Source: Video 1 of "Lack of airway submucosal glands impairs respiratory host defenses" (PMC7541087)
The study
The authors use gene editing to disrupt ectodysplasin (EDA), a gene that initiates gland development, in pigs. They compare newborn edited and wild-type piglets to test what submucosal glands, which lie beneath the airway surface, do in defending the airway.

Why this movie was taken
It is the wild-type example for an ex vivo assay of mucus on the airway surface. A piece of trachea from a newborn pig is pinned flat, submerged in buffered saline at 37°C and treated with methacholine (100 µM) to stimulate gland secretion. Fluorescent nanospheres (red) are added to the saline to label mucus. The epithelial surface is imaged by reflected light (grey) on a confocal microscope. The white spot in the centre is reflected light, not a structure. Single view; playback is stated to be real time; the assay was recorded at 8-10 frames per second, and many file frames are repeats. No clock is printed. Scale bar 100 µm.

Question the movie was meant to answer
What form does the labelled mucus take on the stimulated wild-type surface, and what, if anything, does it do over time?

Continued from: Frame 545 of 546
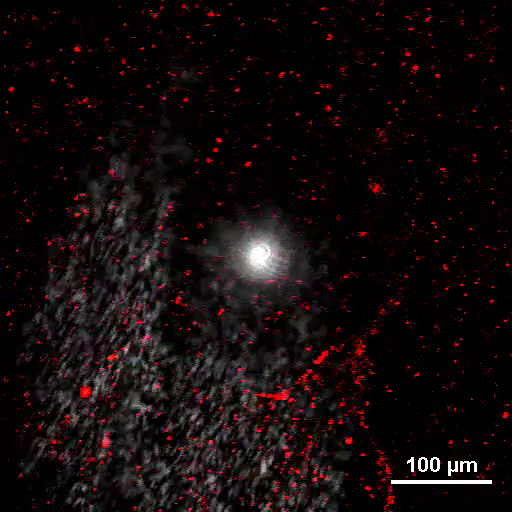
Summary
Stimulated wild-type trachea carries mucus as cohesive, branching strands over a stationary ciliated epithelium, within a continuous stream of isolated nanospheres. In earlier piglet work, glands secreted MUC5B bundles that were carried toward the larynx (PMC5596833). Here neither a duct nor the ciliary beat is visible, so both are inferred. Assuming about 30 file frames per second, the movie lasts about 18 s and a new image comes every 3.6 file frames, or about 8 per second.

At the start, only dispersed nanospheres and clumps are present. The first strand enters by about frame 13 (0.4 s), and strands form a linked network by frame 125 (4 s). It advances about 36 µm per recorded step, roughly 0.3 mm/s, with no measurable stretch, and is gone by frame 177 (6 s). A second network has passed by frame 245 (8 s). No strand is then seen at frames 313 and 381, yet isolated nanospheres keep streaming at 37-39 µm per step. A thick crosswise strand crosses around frames 414-464 (14-15 s), a narrower one around frames 486-530, and linked filaments arrive at frame 545. Strand delivery is therefore irregular, while transport continues between strands.

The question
The labelled mucus takes the form of strands: thick bundles spanning 400-500 µm or more, often cut off by the field edge, joined to one another and to finer beaded filaments. They travel across the field in a consistent oblique direction, largely keep their shape, and then leave or fade, probably out of focus. Frames 125-147 and 443-455 show this best; frame 1 shows nanospheres without strands. The companion EDA-KO recording shows no such long strands: isolated clumps, and one clump and short rod linked by a fine thread (about 150 µm in all), cross its field at comparable or higher speed. This fits thick strands needing glands while transport does not, although it is one recording of each kind, with different label background. The movie answers form and movement clearly. It answers mechanism only partly: ciliary pulling cannot be separated from cilia-driven or other bulk flow. The nanospheres also do not identify the source, since beads gathered on goblet-cell threads in other piglet tracheas (PMC8620232). Without an unstimulated comparison, it cannot show that the strands require methacholine.

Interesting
1. Thick strands often lie across the direction of travel. Crosswise bundles are known in pig trachea, and a model explains them by sticking to MUC5AC threads on goblet cells, which also slows the bundles (PMC10661087). The orientation is clear here, but no tether is seen. Following strands from duct to crosswise position with goblet mucin stained, or laser cutting to look for recoil, would test it.

2. Strands tend to match or lag the fluid. Isolated nanospheres move 33-46 µm per recorded step; the first strand's front moves 20-32 µm where they move about 33, the third 33 against about 38, and the first network nearly keeps pace. The difference is small but repeated. Surface contact, tethers or a slower layer could cause it. Fast volumetric tracking with non-sticky particles, with and without ciliary inhibition, would separate these. The absolute speed, roughly 0.3 mm/s, is far above the few micrometres per second reported for gland bundles on newborn piglet explants (PMC8620232), perhaps because here the tissue is submerged and stimulated.

3. Some 50-80 small nanosphere spots sit still on the epithelium at any time, and about half of the first ones are still there at the end despite passing strands. Their number does not rise. They could be anchored mucus or nanospheres bound to cells, lying beneath strands that ride above them. Retention is clear, its cause unknown. MUC5B and MUC5AC staining with imaging of local ciliary beat could identify them; reducing mucin disulfide bonds would test whether mucus holds them.

